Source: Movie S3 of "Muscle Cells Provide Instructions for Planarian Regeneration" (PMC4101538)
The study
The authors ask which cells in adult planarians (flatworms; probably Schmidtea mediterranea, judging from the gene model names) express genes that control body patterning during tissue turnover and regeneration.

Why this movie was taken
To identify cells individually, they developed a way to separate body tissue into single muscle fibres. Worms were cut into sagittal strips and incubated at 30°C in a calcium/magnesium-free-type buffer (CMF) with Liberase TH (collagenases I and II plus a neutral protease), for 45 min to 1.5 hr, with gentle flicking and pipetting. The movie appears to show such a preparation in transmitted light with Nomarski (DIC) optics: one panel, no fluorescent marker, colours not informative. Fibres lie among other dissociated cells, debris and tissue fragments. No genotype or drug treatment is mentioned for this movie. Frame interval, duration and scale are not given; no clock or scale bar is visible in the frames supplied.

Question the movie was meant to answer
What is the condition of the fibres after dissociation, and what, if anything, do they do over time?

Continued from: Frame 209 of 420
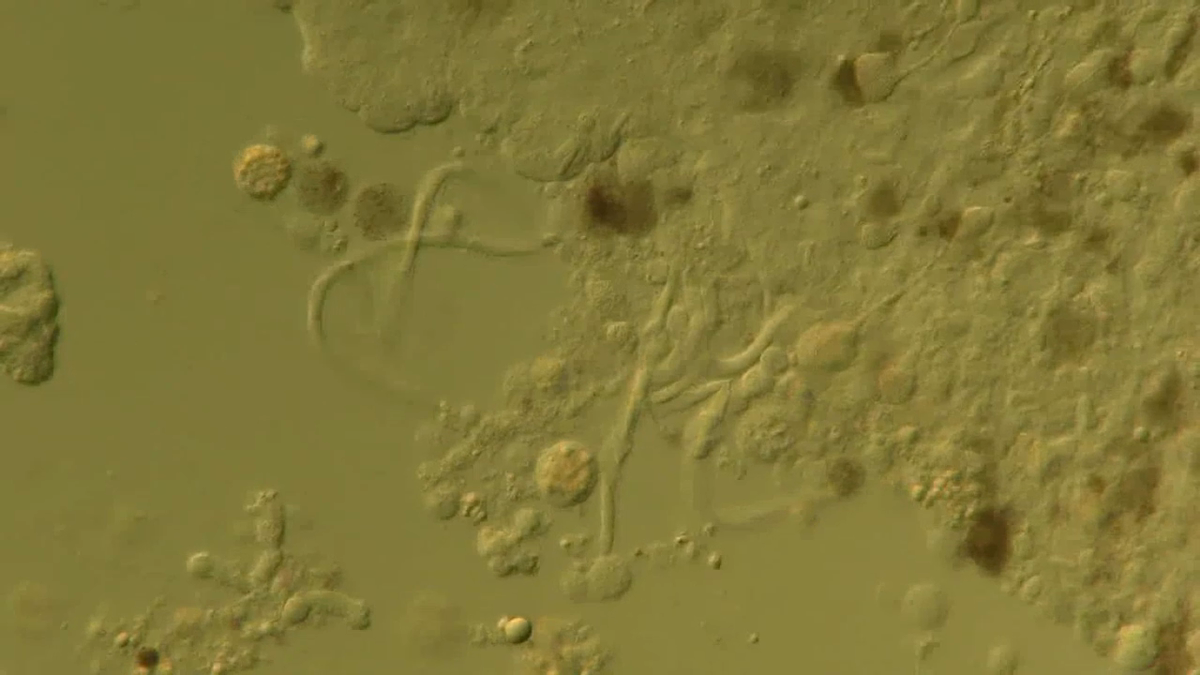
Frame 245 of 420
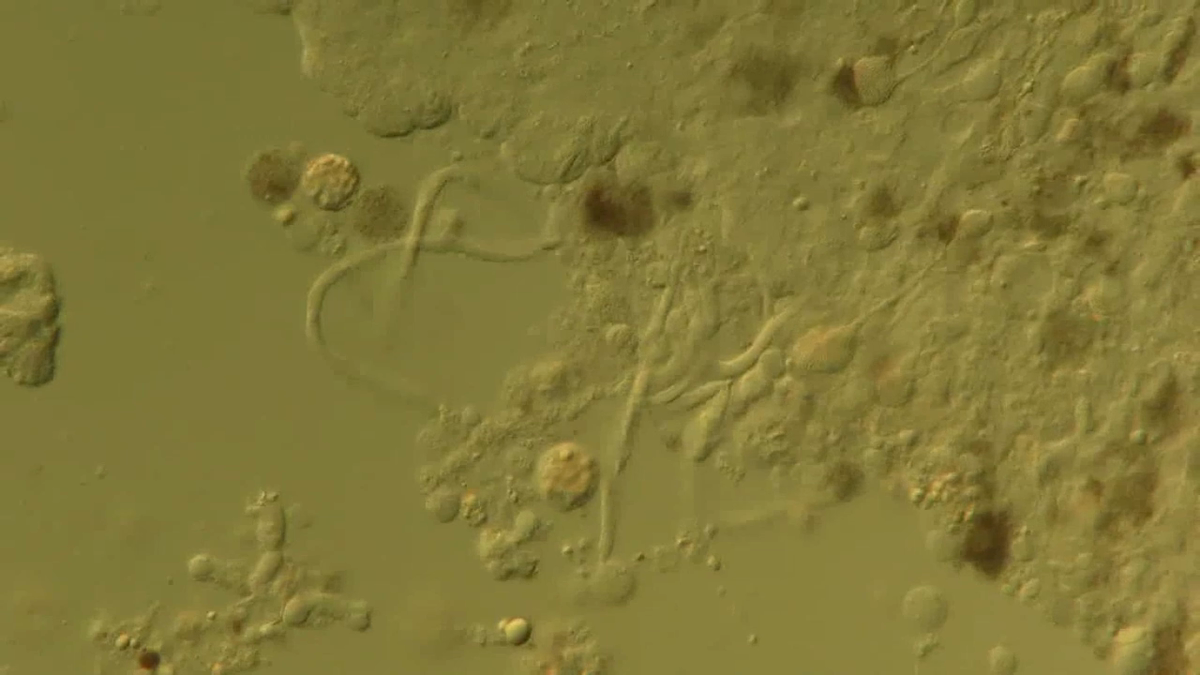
The attached cells rotate again as one stiff body, while the muscle fibres neither contract nor relax. The pale granular cell swings over its darker partner, carrying the small pale cell with it, through nearly half a clockwise turn: slow at first, fastest midway, then slow again. The slow phases come when the pair lies in line with the stationary dark cell, first with the darker partner against it and now with the pale cell. A steady driver meeting contact or drag from that neighbour could therefore explain the stop-start motion without uneven ciliary beating. Cilia remain only a guess.

The curved fibre keeps its bends from the tissue edge to the small round bodies near the tangle, so it is probably resting, perhaps now lightly held at both ends. While its shaft is sharp midway through the interval, the knob is again small and its neck meets that shaft, as before the earlier focus change. It has therefore not grown. It could be that fibre's side-set cell body or a bleb; no nucleus is resolved.

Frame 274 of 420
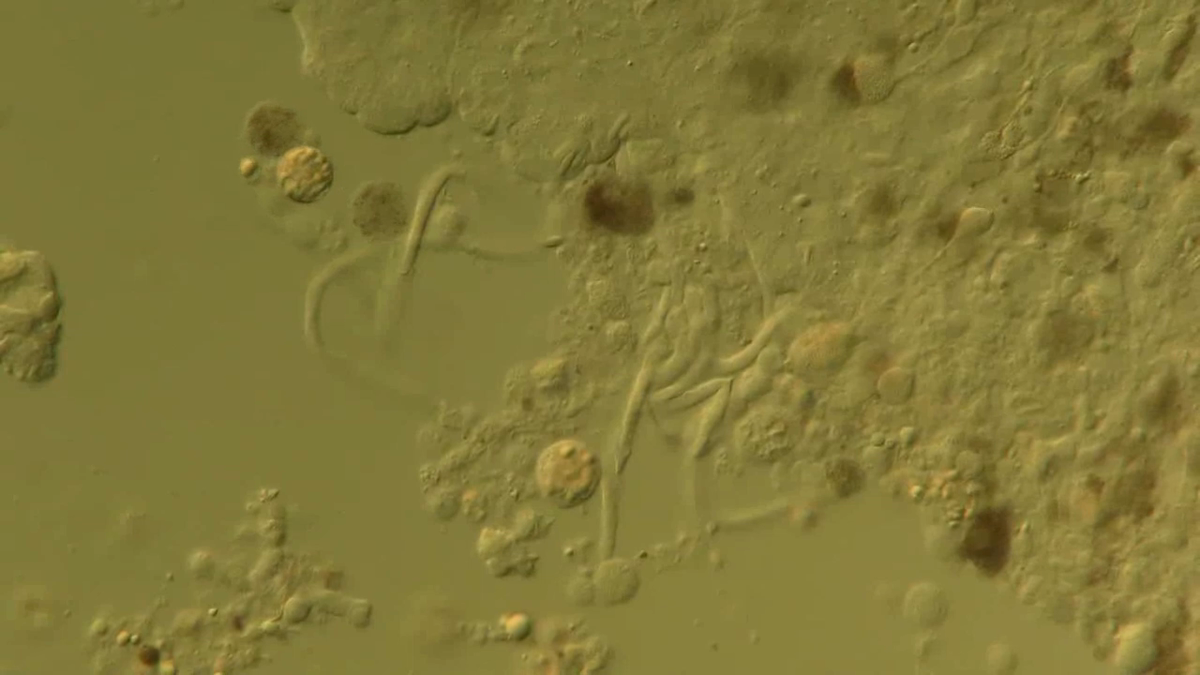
The attached cells keep turning as one stiff body, now slowly and fairly steadily, while the muscle fibres neither shorten nor lengthen visibly. The darker partner rises and the pale granular cell swings beneath it, with the small pale cell keeping its place. Together they make about one-seventh of a clockwise turn, perhaps quickening at the end. The group also edges away from the stationary dark cell. Turning stays slow after this gap opens, so direct contact cannot be the whole brake I proposed; fluid drag or an uneven driver may contribute. Cilia remain unresolved, and a local eddy is still possible.

Refocusing sharpens the crossing fibre's shaft and fades the curved one, whose bends are unchanged; both are probably at rest. The knob again appears as a wide, rounded body at this level, as it did the last time the crossing fibre was sharp. The repeat shows a stable, rounded structure that extends above or below the curved fibre, which makes a side-set cell body more plausible than a small bleb.

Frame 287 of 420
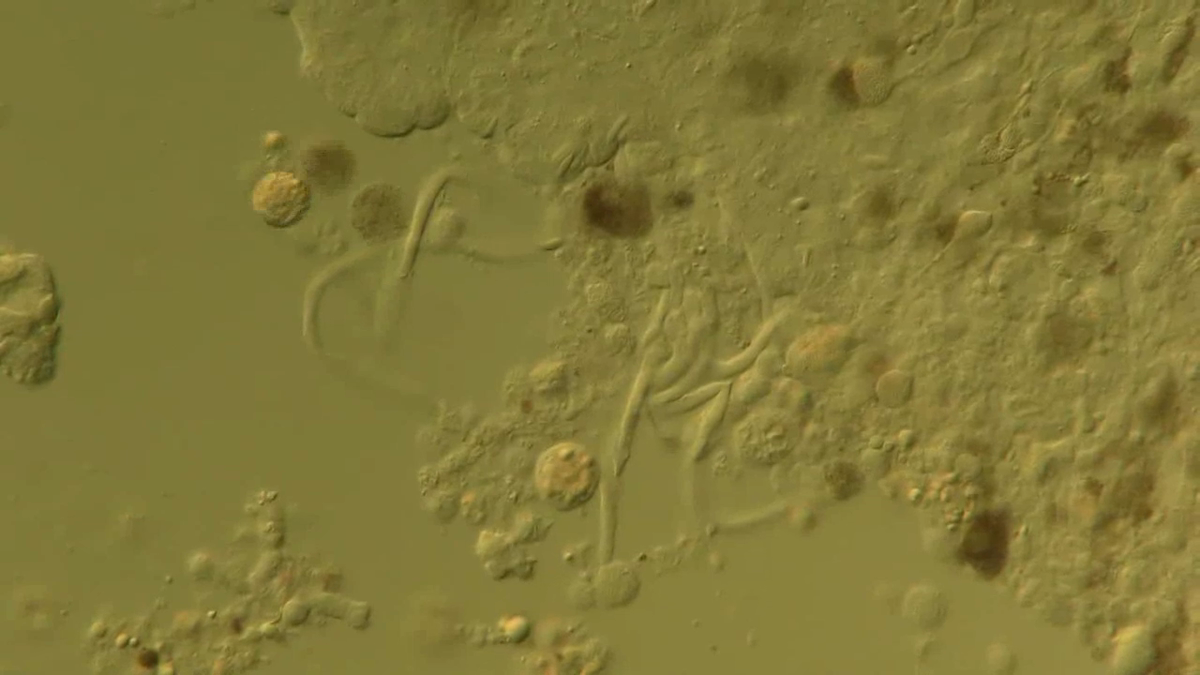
The attached cells speed up again, while the muscle fibres stay at rest. The darker partner passes over the top of the pale granular cell and drops toward the stationary dark cell, and the small pale cell follows behind it. Together they make about a quarter of a clockwise turn, accelerating throughout and fastest at the end. That speeding up comes as the darker partner nears its neighbour, so simple crowding is a poor explanation for the earlier slow phases. Cilia or a local eddy remain possible drivers.

The darker partner blurs late while the fibres stay sharp, so that cell has moved in depth. It also separates slightly from the small cell in projection. The group is therefore probably turning about a tilted axis, or its contacts have some give; my "one stiff body" in the plane was too simple.

With focus nearly constant, both crossing fibres keep their bends and lengths, firmer evidence of rest. The rounded knob also stays put; whose cell body it is remains unresolved.

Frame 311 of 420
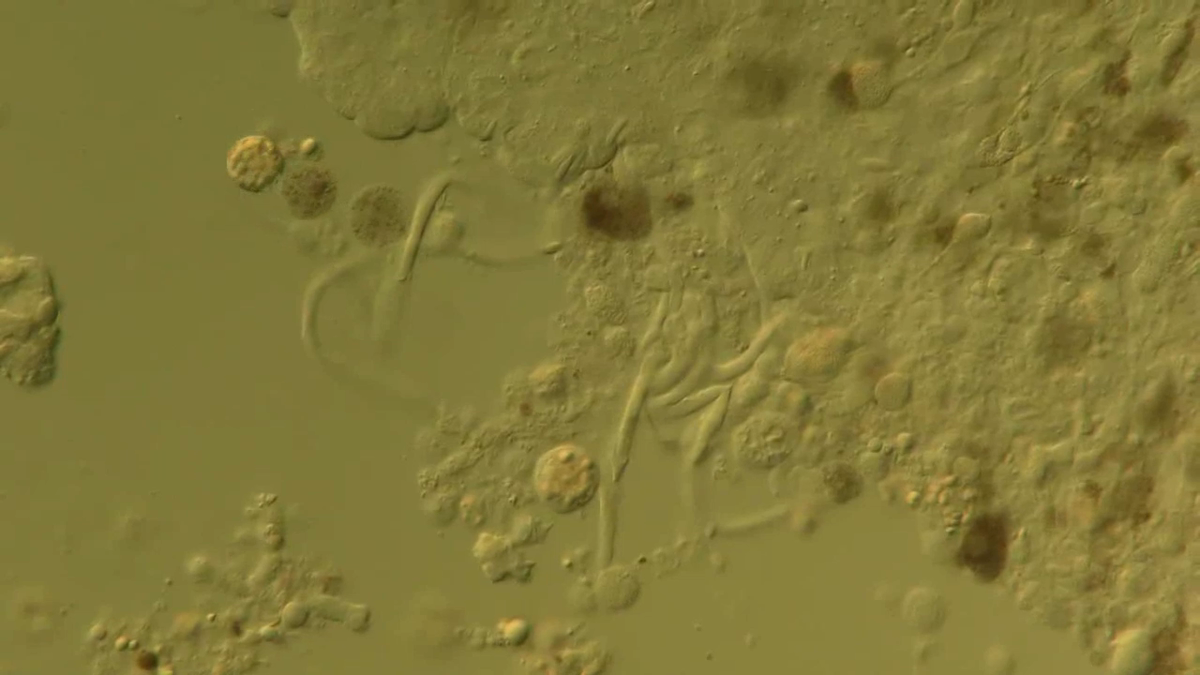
The attached cells brake as they meet their neighbour, while the muscle fibres remain at rest. The darker partner drops quickly until it almost touches the stationary dark cell. Rotation then slows sharply and stays gentle as the group backs away and the pale granular cell climbs past it. Overall the pair makes about one-sixth of a clockwise turn. I dismissed crowding too readily, since close approach does coincide with braking here, but the continued slowness after the gap reopens suggests that fluid drag or a varying driver also matters. Cilia remain unresolved, and a local eddy is possible.

The darker partner regains its granular detail while the fibres' focus barely changes, so it has moved back through depth, supporting rotation about a tilted axis. The small cell keeps roughly its distance from the pale one, with faint material between them, probably residual adhesion or matrix that survived digestion.

Both crossing fibres keep their bends and lengths, showing neither contraction nor relaxation.

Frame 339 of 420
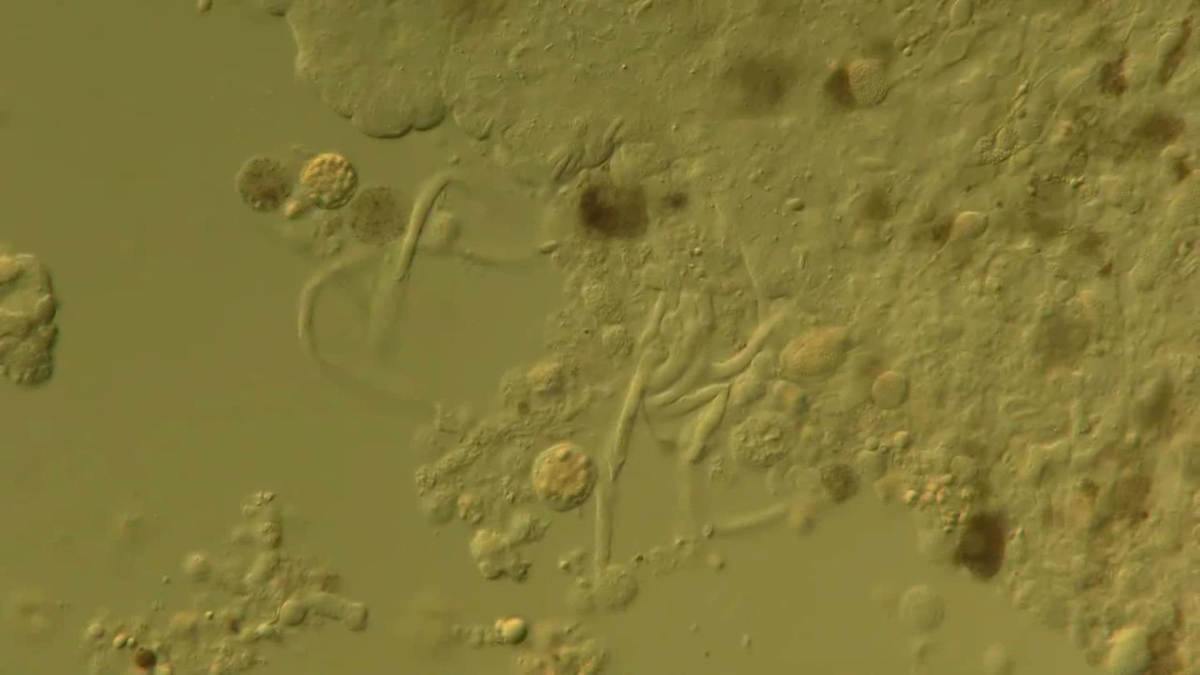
The attached cells complete another bout of turning while the muscle fibres stay at rest. The pale granular cell climbs over its darker partner and comes down almost against the stationary dark cell, making about two-fifths of a clockwise turn: slow at first, fastest midway, then slow again. The pale and dark cells keep their spacing, so they remain firmly attached. The pale cell briefly loses its granular detail at mid-swing and then regains it, again suggesting an axis tilted in depth. The small cell follows on its residual connection but ends nearer the pair and looks drawn out, so that link may be flexible.

Slow phases recur when the pair lies roughly in line with its neighbour. Crowding could cause this, but an elongated pair in steady shear flow would also tumble this way. My earlier preference for cilia was therefore too strong; none are resolved.

Both crossing fibres keep their bends and lengths, so the cells' turning is no measure of contractility.

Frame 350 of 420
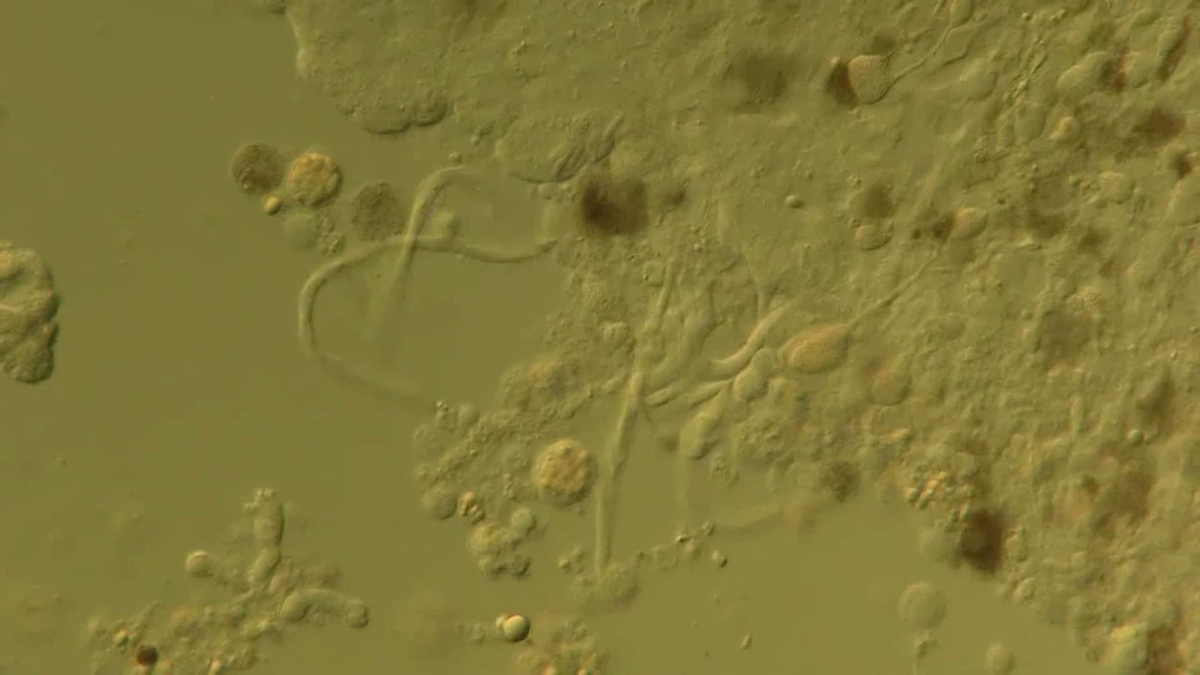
The muscle fibres remain at rest, while the attached cells enter another slow phase. The pale granular cell and its darker partner turn clockwise by only about one-thirtieth of a turn and back away from the stationary dark cell. Turning stays slow as the gap opens, so contact alone is a weak brake; tumbling in shear flow remains possible, and cilia are still unresolved. The small cell now resolves as a compact sphere beside the pair, so its drawn-out look was probably defocus and my evidence for a flexible link was weak.

At this new depth, the curved fibre sharpens into an unbroken strand from the tissue edge around its bend, with its curves unchanged, which indicates neither contraction nor relaxation.

Within the tissue, an oval cell beside the tangle now shows a thin process leading away from it, as does a rounded cell farther off. These could be gland cells with long secretory necks, neurons or muscle cells; shape cannot decide. Focus revealed these processes rather than growth, and they suggest that gentle digestion preserved delicate extensions too.

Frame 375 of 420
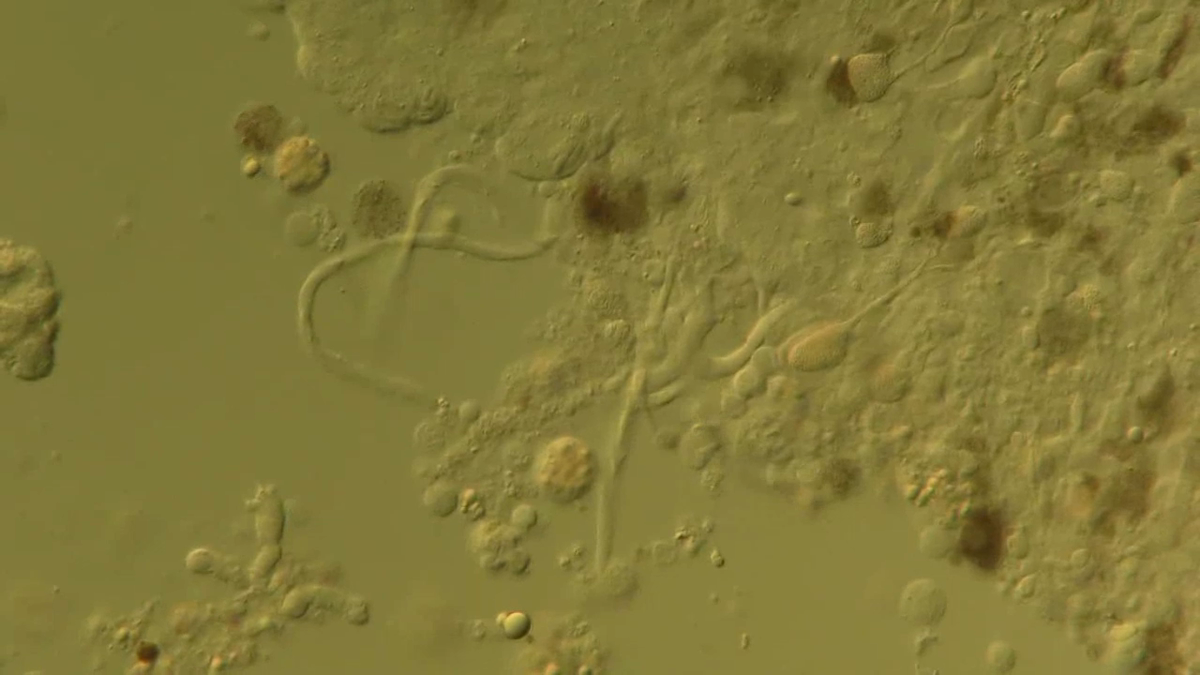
A third muscle fibre contracts. The hooked fibre at the far edge of the tangle keeps its place until about frame 364, then its bent free part lifts off its corner, sweeps toward the tissue and shortens within about twelve frames, ending drawn up against the dark cell there. A small cell at its outer end is pulled along with it, and a blunt stub beside the neighbouring spindle-shaped fibres rounds up. The focus hardly changes, and the debris just below and the upright fibre stay in place, so neither defocus nor bulk flow explains it. Contractile machinery is thus still working long after the first cycles. What triggered it is not visible; leaked or stored calcium is a guess.

The two crossing fibres keep their bends, so again only one part of the preparation responds.

The attached cells leave their slow phase and turn faster. The pale granular cell swings down past its darker partner through about one-twelfth of a clockwise turn, fastest toward the end, and the group moves about half a cell diameter away from the stationary dark cell toward the tissue fragment, so it is not firmly anchored. Cilia remain unresolved.

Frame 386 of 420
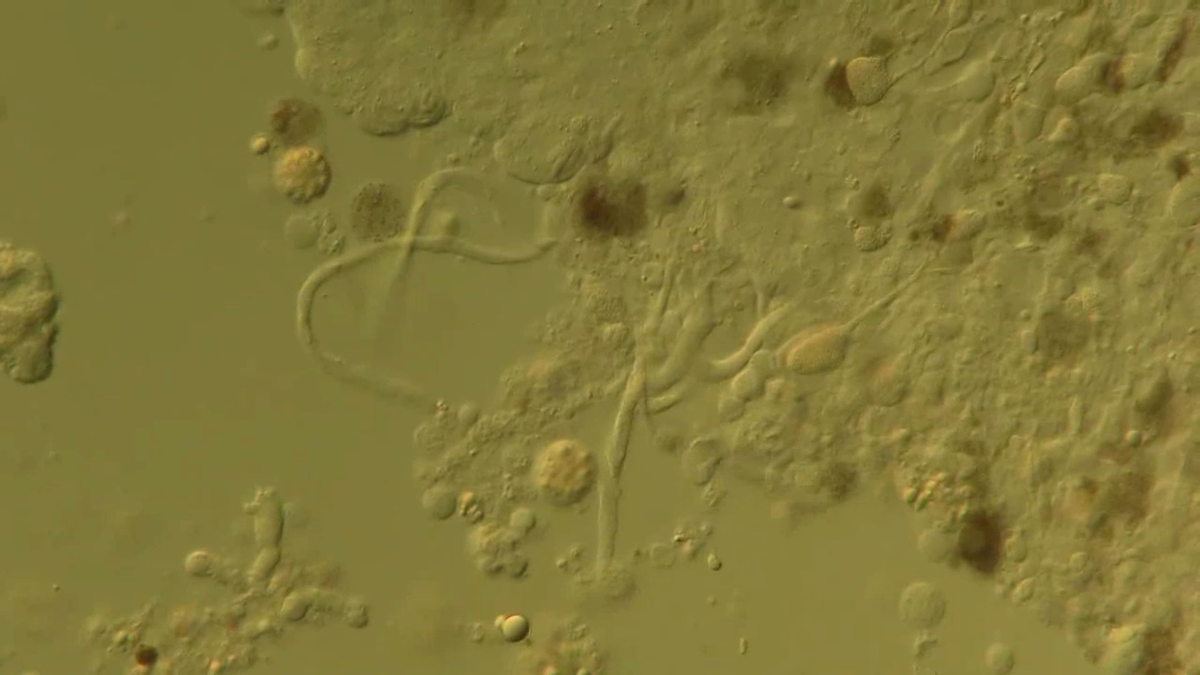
The attached cells go from a slow phase into a faster one, while the hooked fibre stays drawn in and the other muscle fibres hold their length. The darker partner swings over the pale granular cell, carrying the small sphere round with it. They make about one-eighth of a clockwise turn, several times faster than in the previous interval and quickest in its later part. Spacing among the three hardly changes, so their contacts hold.

The fluid offers a new clue. A small round body beyond the cluster moves toward the tissue, a fine particle inside the curved fibre's loop drifts the opposite way, and a speck on the open-fluid side creeps slowly round between them. All three move clockwise about the cluster, far more slowly than it turns. That looks like fluid circulating around these cells rather than a simple one-way shear. Cilia on or beneath the cluster could stir it, but none are seen, and the particles' depths are unknown.

The hooked fibre's continued shortening, with no sign of return yet, suggests sustained activation or lost elastic recoil. Both crossing fibres keep their bends despite the moving fluid.

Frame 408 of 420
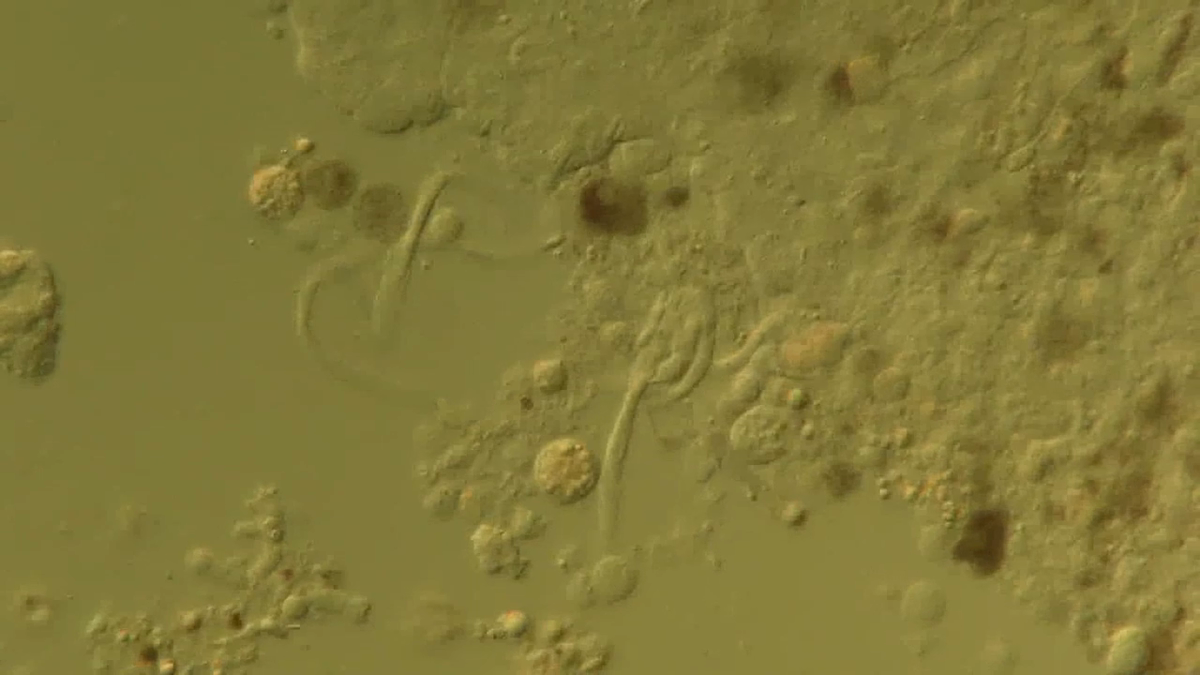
The attached cells swing quickly and then stall beside the stationary dark cell, while the hooked fibre stays retracted. The darker partner comes down over the pale granular cell in about a quarter of a clockwise turn, almost all in the first half and quickening until it nearly touches its neighbour. The group also drifts back from the tissue fragment, reversing its earlier travel. A steady circulation should ease the pair round gradually, so this late peak and abrupt stop suggest that close contact also brakes it. Cilia remain unresolved. The small sphere turns with the pair, and a thin strand now seems to link them, probably residual adhesion or matrix.

A large focus change passes back through the level where the hooked fibre's free part used to be sharp, and it is not there, so it has not relengthened. The upright fibre beside it stays long. The same focus change sharpens the crossing fibre and fades the curved one, without contraction. The knob, narrow at the curved fibre's depth, is wide and rounded here, so it spans both levels, supporting a cell body over a small bleb; its owner remains uncertain.

